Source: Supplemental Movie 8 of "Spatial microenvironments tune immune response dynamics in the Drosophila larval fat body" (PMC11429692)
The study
The authors inject bacteria into early third-instar Drosophila larvae, image fluorescent reporters of antimicrobial peptide genes in the fat body, and test what sets where these genes are expressed, including whether blood flow driven by the heart matters.

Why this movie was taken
It checks one method meant to disrupt the heartbeat, overexpression of the potassium channel Ork1 in the larval heart (NP1029-Gal4 driving UAS-Ork1). Both panels show larvae of this genotype. Left: Ork1 overexpression, with no injection mentioned. Right: Ork1 overexpression after a mock microinjection (no bacteria), at about 6 hours post-injection. The grey signal is green autofluorescence, used to see the heart; there is no added marker. Anterior is to the left. The movie is in real time, with a printed clock from 0.00 to 8.91 s over 100 frames. Scale bar 250 µm.

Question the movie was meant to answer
What, if any, heart movement is seen in each larva, and does it differ between the two panels?

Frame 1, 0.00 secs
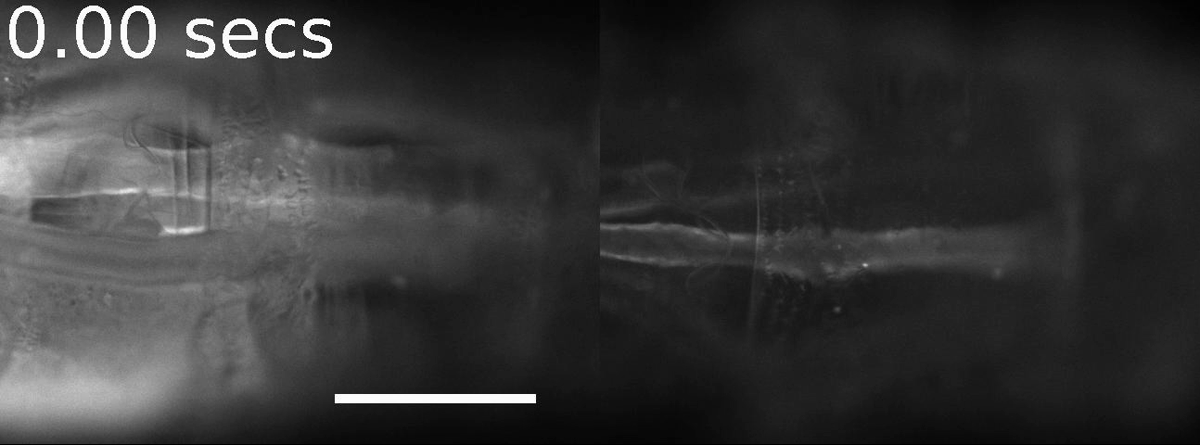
The larval heart is the posterior part of the dorsal vessel, a muscular tube under the dorsal midline that opens forward into the narrower aorta. In a normal larva, cardiomyocytes drive their own rhythm at a few beats per second: the wall contracts, pushes hemolymph forward, then relaxes and refills through the valved ostia, helped by elastic pull from the alary muscles. This circulation carries bacteria and immune signals past the fat body. Ork1 is a constitutively open potassium channel. Overexpressed in cardiomyocytes, it should hold them near the potassium equilibrium potential, too hyperpolarized to fire, so the heart should stop, probably relaxed. The movie tests whether it does, with and without the wound of a mock injection.

In the mock-injected larva, autofluorescence outlines two roughly parallel walls, about 50 µm apart, enclosing an open lumen that continues posteriorly as a blurrier tube. In the uninjected larva, bright edges near the midline probably mark the vessel wall, crossed by fine branching tubes that look like tracheae. Neither vessel looks collapsed, but one frame cannot distinguish an arrested heart from one caught between beats.

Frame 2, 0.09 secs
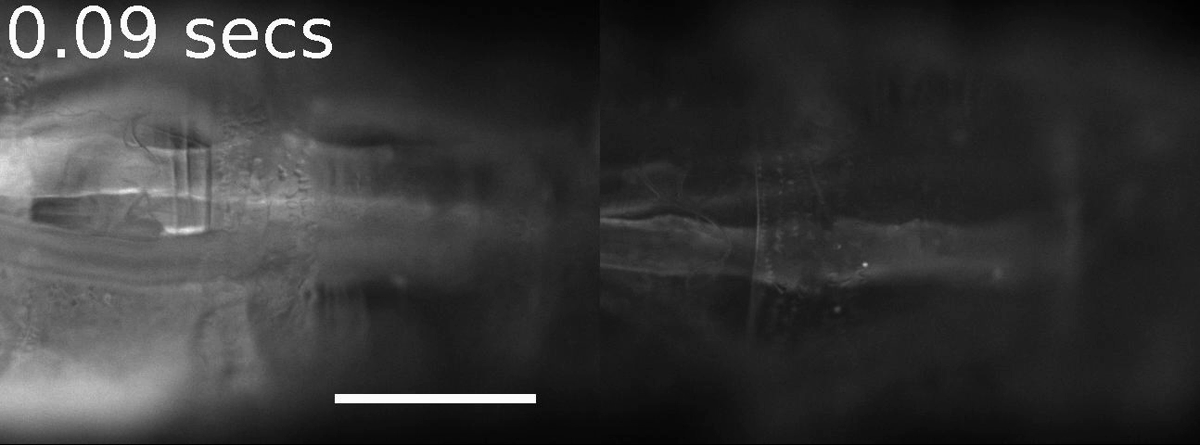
The mock-injected larva's heart is moving despite Ork1. Within 0.09 s its walls spread apart, widening the vessel from roughly 50 to 70 µm along much of its visible length, and the wall outlines dim as they move. Specks lying over the vessel, probably in the cuticle, stay put, so the vessel itself dilated rather than the body shifting. The speed and extent fit diastole: the cardiomyocytes relax, and elastic recoil, helped by the alary muscles, reopens the lumen for hemolymph. The first frame therefore probably caught this heart near the contracted end of a beat, not at rest.

If so, its cardiomyocytes can still depolarize and contract, perhaps because the Ork1 current is too weak or uneven to silence them. A single dilation could still be passive filling; repeated cycles would settle it.

The uninjected larva's presumed vessel edges do not visibly move, as expected for arrest, but 0.09 s could fall within a pause between beats.

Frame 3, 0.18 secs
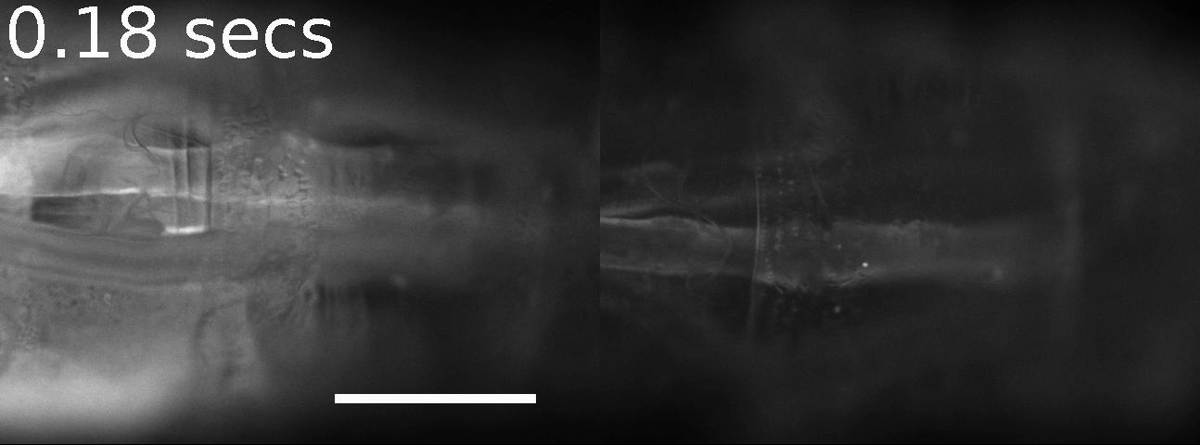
The mock-injected larva's heart remains dilated. After the rapid widening in the previous interval, its walls stay about 70 µm apart, with no clear further spreading and no return toward the narrow state. The cardiomyocytes are probably relaxed, with elastic tension in the wall and alary muscles holding the lumen open while it finishes filling. This plateau fits the diastolic part of a beat. However, a heart that had simply stopped in the relaxed state would look the same, so a second contraction is still needed to show a rhythm.

In the uninjected larva, the presumed vessel edges and the tracheae crossing them again keep their positions, with only faint shading changes in the tissue around them. That makes 0.18 s without clear wall movement, a sizeable part of a normal larval beat. It slightly strengthens the case for Ork1 silencing this heart, but a slow rhythm or long pause remains possible.

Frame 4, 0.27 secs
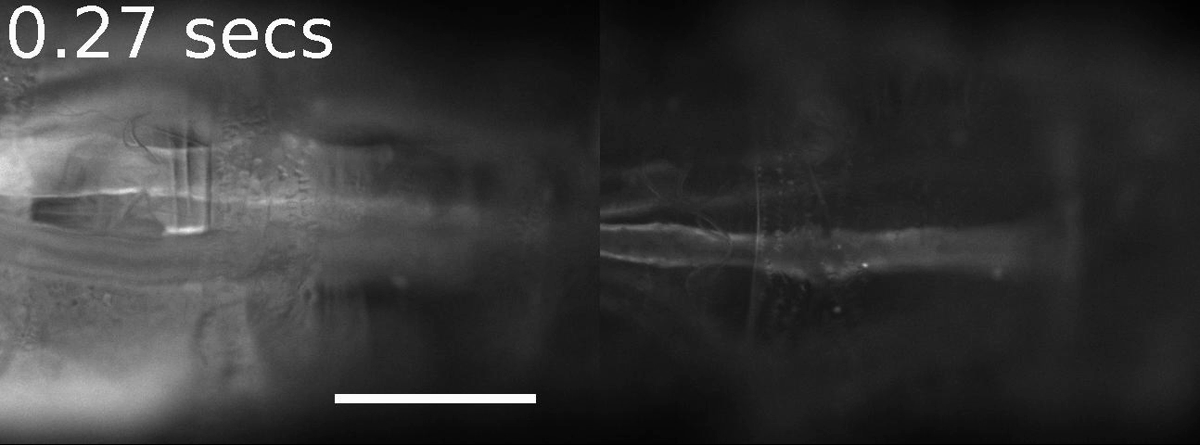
The mock-injected larva's heart contracts again, so its dilated state was a diastolic pause rather than arrest. Within 0.09 s both walls move toward the midline, narrowing the lumen from roughly 70 to 50 µm along much of the visible tube, and the wall outlines brighten as they did at the start. The overlying specks stay fixed, which argues against body movement and for active shortening of the circular myofibrils, probably driven by calcium entry after depolarization. Such a squeeze should expel hemolymph, though flow itself is not visible. Narrow, wide and narrow states within about 0.27 s suggest roughly three to four beats per second, near the normal larval range; one cycle at this sampling cannot fix the rate or the direction of the wave. Ork1 has evidently not silenced these cardiomyocytes.

The uninjected larva's presumed vessel edges remain still through that whole cycle, which strengthens the case for arrest there.

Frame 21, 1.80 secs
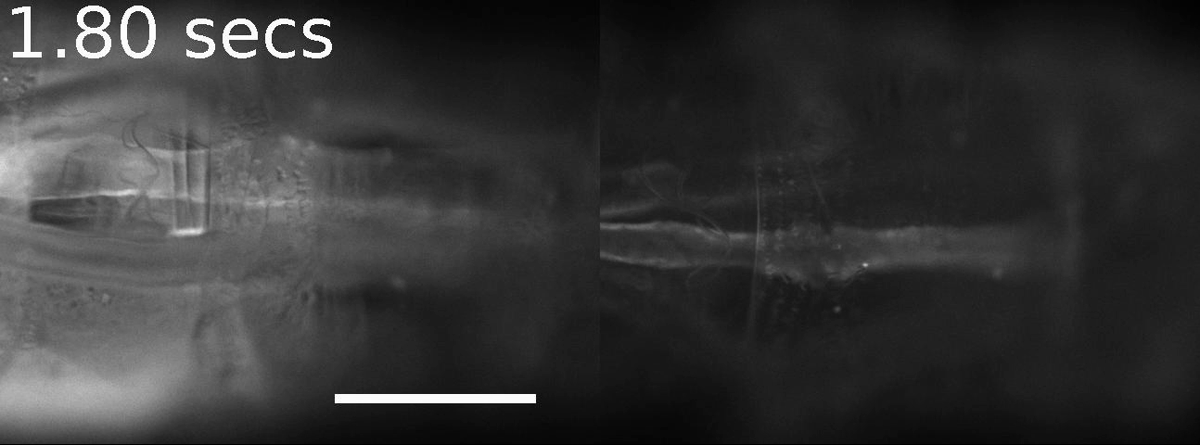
The mock-injected larva's heart keeps beating. It completes six beats between 0.27 and 1.80 s, about 0.255 s each or just under four per second, and every squeeze returns the walls to nearly the same contracted width. Its cardiomyocytes are therefore firing and relaxing repeatedly, so the earlier squeeze was not an isolated twitch. Ork1 has not imposed a lasting block here; weak or patchy expression is one possible reason, but the movie cannot show channel levels.

In the uninjected larva, the presumed vessel edges stay still through the same six beats. Between about 1.0 and 1.4 s, however, tissue along the midline behind the tracheae dims while the posterior body brightens, and both have begun to reverse by 1.80 s. The midline edges do not close together during this change. A slow body-wall or visceral contraction, altering how tissue lies beneath the cuticle, is likelier than a heartbeat, though one very slow beat cannot be ruled out from a single event. Arrest is now more plausible than a short pause. With one larva per condition, injection cannot be credited with the difference.

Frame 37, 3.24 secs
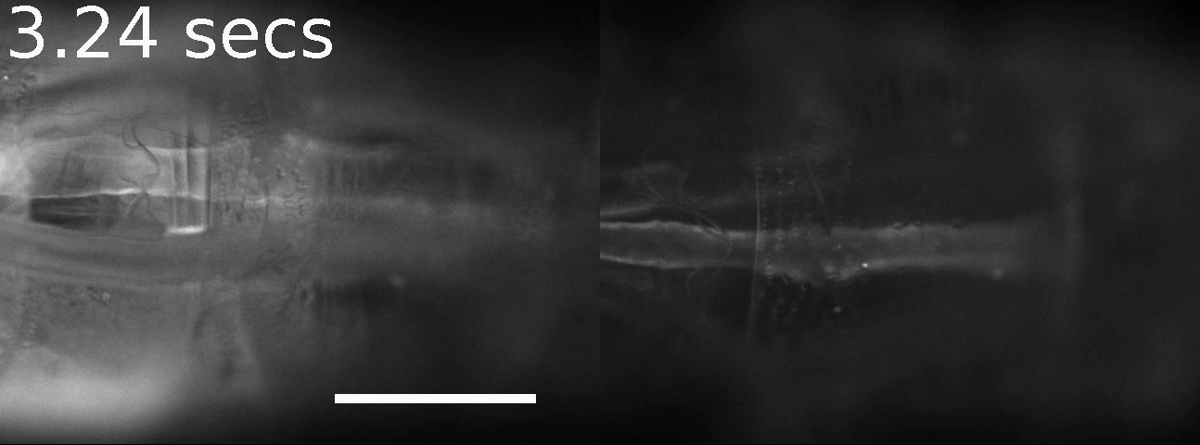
The mock-injected larva's heart keeps a steady rhythm with no sign of running down. Its walls are contracted at 3.06 s, widely separated at 3.15 s and contracted again at 3.24 s, and the contracted outline closely matches that at 1.80 s. The cardiomyocytes therefore still complete rapid cycles of shortening and relaxation. The open phase spans only one sampled image here, against two in the first beat, but at 0.09 s sampling this does not show a faster rate. Most of the visible tube changes width within one sampling step, so excitation is probably spreading efficiently between cardiomyocytes, too fast in any single beat to reveal wave direction.

In the uninjected larva, the presumed vessel edges stay put too. The midline tissue recovers from its earlier dimming, then dims again at about 2.9 to 3.2 s as the posterior body brightens, roughly 1.9 s after the first such change. The repeat suggests a slow muscle action, probably of the gut or body wall. It is far slower than a normal heartbeat and leaves the midline edges in place, so arrest remains the better reading, provided those edges really are heart wall.

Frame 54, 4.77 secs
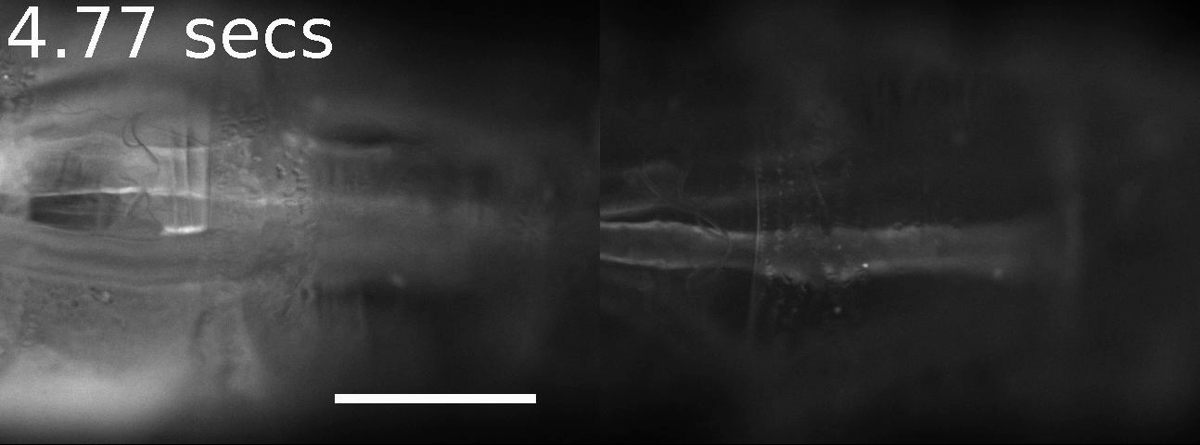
The mock-injected larva's heart is still beating at the same pace. It is closing at 4.50 s, fully contracted at 4.59 s, broadly open at 4.68 s and nearly narrow again by 4.77 s, with an outline closely matching that at 3.24 s. Its cardiomyocytes therefore keep firing and relaxing without visible loss of amplitude. At 4.59 s both the anterior stretch and the posterior tube are at their narrowest, so the whole visible heart reaches systole within the same image, as expected if excitation crosses it in much less than 0.09 s.

In the uninjected larva, the slow midline dimming of 2.9 to 3.2 s fades and no third such change follows, which argues against a regular slow beat. The midline edges jump sideways together by about 2 µm near 4.05 s, without closing on each other. Since 3.24 s, cuticular creases near the midline have smoothed and a dark space beside the posterior vessel has become more distinct. Body-wall or visceral movement probably explains these shifts, suggesting that other muscles still work while the heart appears silent, as Ork1 should produce. The deeper posterior heart is too blurred to exclude weak beating there.

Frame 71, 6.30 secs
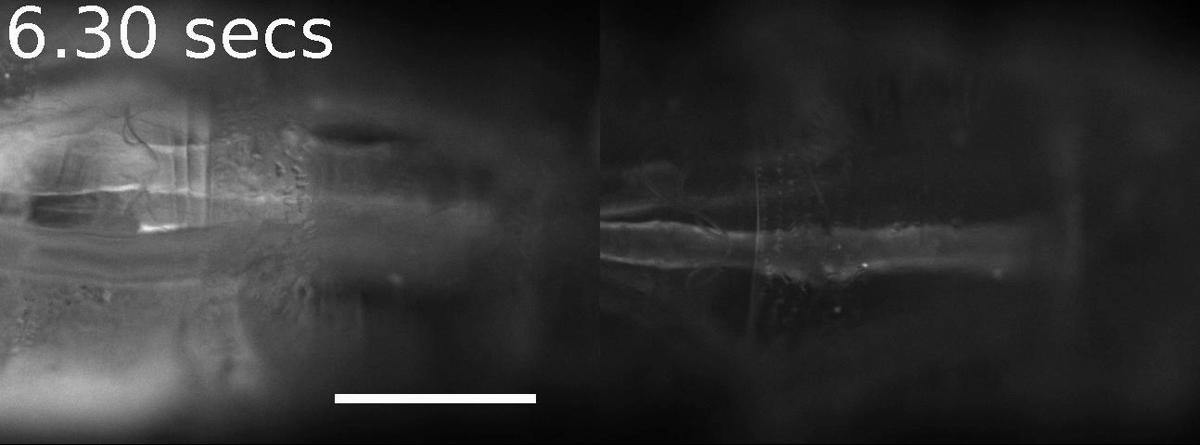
The mock-injected larva's heart is still pumping after more than six seconds. It is closing at 6.03 s, fully narrow at 6.12 s, broadly open at 6.21 s and nearly narrow again at 6.30 s, with an outline matching that at 4.77 s. The cardiomyocytes therefore recover full excitability between beats, with no sign that a sustained potassium leak is progressively weakening them.

The uninjected larva shows no wall movement through this cycle. The bright stretch of the lower edge has moved forward by roughly 30 µm since 4.77 s, but the nearby trachea and the folds crossing it stayed within about 1 µm along the body, while all of them drifted sideways by about 3 µm. A fold or pocket wall changing shape as the body wall shifts is likelier than a heart beating. That makes these edges less certain as heart wall than earlier notes assumed. The broad, blurred band behind them, roughly 110 µm wide, could instead be the heart itself. It also keeps its width, which would fit arrest in a dilated state, as Ork1 hyperpolarization predicts.

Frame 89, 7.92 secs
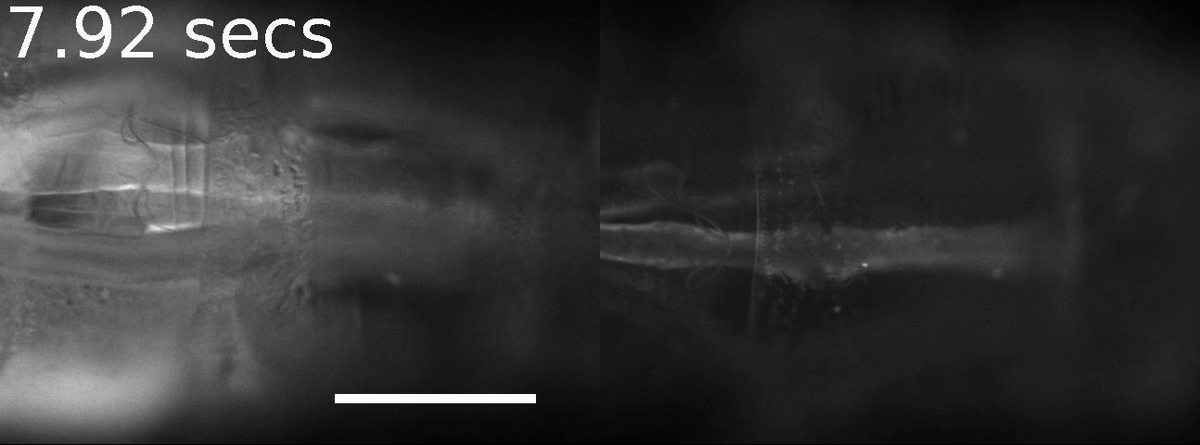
The mock-injected larva's heart still completes full beats near the eight-second mark. It is contracted at 7.65 s, widely open at 7.74 s, closing at 7.83 s and fully narrowed at 7.92 s, with contracted and open widths close to those of earlier cycles, so its cardiomyocytes keep both rhythm and stroke despite the Ork1 transgene. At 7.92 s the posterior tube is as fully contracted as the anterior stretch, about 53 µm against 75 µm when open. The whole visible heart therefore squeezes almost together, and no travelling wave can be read from these images. The squeeze should expel hemolymph, but its direction of flow is not visible.

In the uninjected larva, neither the bright edges nor the broad band behind them narrows and widens through this cycle. The bright stretch of the lower edge has moved roughly 10 µm back since 6.30 s, and the trachea beside it has bowed into a clearer loop. Both then hold nearly still through the mock-injected larva's beat, so slow body-wall or visceral movement remains likelier than a heartbeat, and arrest the better reading.

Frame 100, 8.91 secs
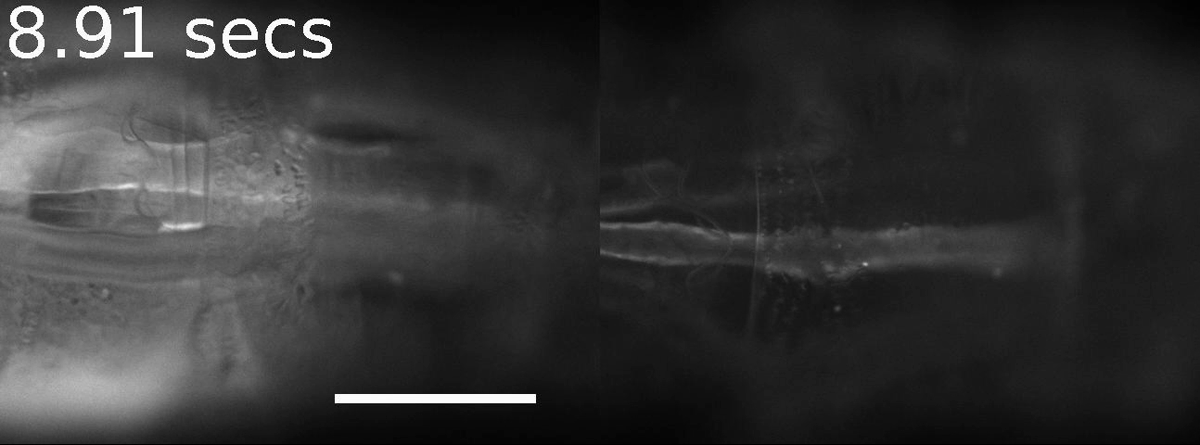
The mock-injected larva's heart completes another full beat at the end of the recording, so Ork1 has not stopped it. It is contracted at 8.64 s, nearly open at 8.73 s, about 70 µm wide at 8.82 s and narrow again by 8.91 s. It has now made 35 beats in 8.91 s, about 0.255 s each, and the last strokes are as large as the first, so its cardiomyocytes show no visible fatigue.

In the uninjected larva, no structure near the midline widens and narrows through that beat. The bright stretch of the lower edge has moved back by roughly 17 µm since 7.92 s, mostly between 8.37 and 8.64 s, and then holds still, again suggesting slow body-wall or visceral movement. Arrest is the best reading, although weak beating in the blurred posterior heart cannot be excluded.

The panels therefore differ: no visible heartbeat versus a steady rhythm at just under four beats per second. Wounding might restore excitability, for example by altering hemolymph potassium, but that is a guess. Variable Ork1 expression is another possibility: in other work, larval hearts overexpressing Ork1 under a different cardiac driver still beat (PMC12386602). One larva per condition cannot separate the two.

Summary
The larval heart is a tube of cardiomyocytes that contracts, then reopens by elastic recoil and alary muscle tension, moving hemolymph past the fat body. Ork1 should hold cardiomyocytes too hyperpolarized to fire.

In the mock-injected larva they still fire. The heart is contracted at 0.00 s (about 50 µm wide), opens to about 70 µm by 0.09 s, stays open at 0.18 s and contracts again at 0.27 s. It makes 35 such beats in 8.91 s, about 0.255 s each, with no loss of stroke. The cardiomyocytes therefore depolarize, shorten and recover repeatedly, and the whole visible tube squeezes almost together.

In the uninjected larva, no midline structure widens and narrows rhythmically. Midline tissue dims and recovers slowly twice, near 1.0-1.4 and 2.9-3.2 s, without a third event. Later the midline drifts sideways by a few micrometres, and a bright fold beside it changes shape, its bright stretch moving forward by 6.30 s and back by 8.91 s. Body-wall or visceral muscle activity probably causes these changes. This fits a silenced heart in a larva whose other muscles still work.

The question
The mock-injected larva has a regular heartbeat at about 3.9 beats per second; the uninjected larva has no visible heartbeat, only slow, irregular tissue movement. The panels therefore differ. The clearest evidence is the mock-injected heart contracted at 0.00 s, open at 0.18 s and contracted at 0.27 s, repeated to 8.64-8.91 s, while the other larva shows no such cycle. Its heart wall moves about 20 µm in total width per beat; a rhythmic wall movement of even about 2 µm at that rate should have been detectable in the uninjected larva if its wall is among the structures seen.

The movie answers the question clearly for the mock-injected larva and partly for the uninjected one, because its heart wall is not identified with certainty and weak or deep posterior beating could be missed. It cannot show that injection caused the difference: there is one larva per condition, and no beating record of the injected larva beforehand.

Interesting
1. The mock-injected heart beats near the normal larval rate with steady stroke. Wounding may restore excitability, or Ork1 may simply not silence every heart; larval hearts overexpressing it under another cardiac driver still beat (PMC12386602). I am sure of the beating, not its cause. Film the same larvae before and after mock injection, with unhandled controls, and measure Ork1 in each heart.

2. Contraction is almost simultaneous along the visible tube. When all 35 beats are overlaid, the posterior end seems to reopen some 10-20 ms after the anterior stretch, so there is no sign of relaxation starting posteriorly. Confidence in that small lag is low because the posterior tube is out of focus. Imaging at 100 frames per second or more, with a cardiac calcium reporter, would reveal any wave's direction and whether Ork1 alters it.

3. The tube has a waist beside a cuticular crease, about 42 µm wide when contracted and 60 µm when open, against roughly 55 and 75 µm just in front of it. It is present in both phases, so it is a lasting narrow segment rather than a late contraction. It could be the heart-aorta boundary, where a two-cell valve sits in Drosophila larvae (PMC13156796), or the crease could distort the outline. Its identity is a guess. A cardiomyocyte membrane marker with tracer beads in the hemolymph would show whether flow is gated there.

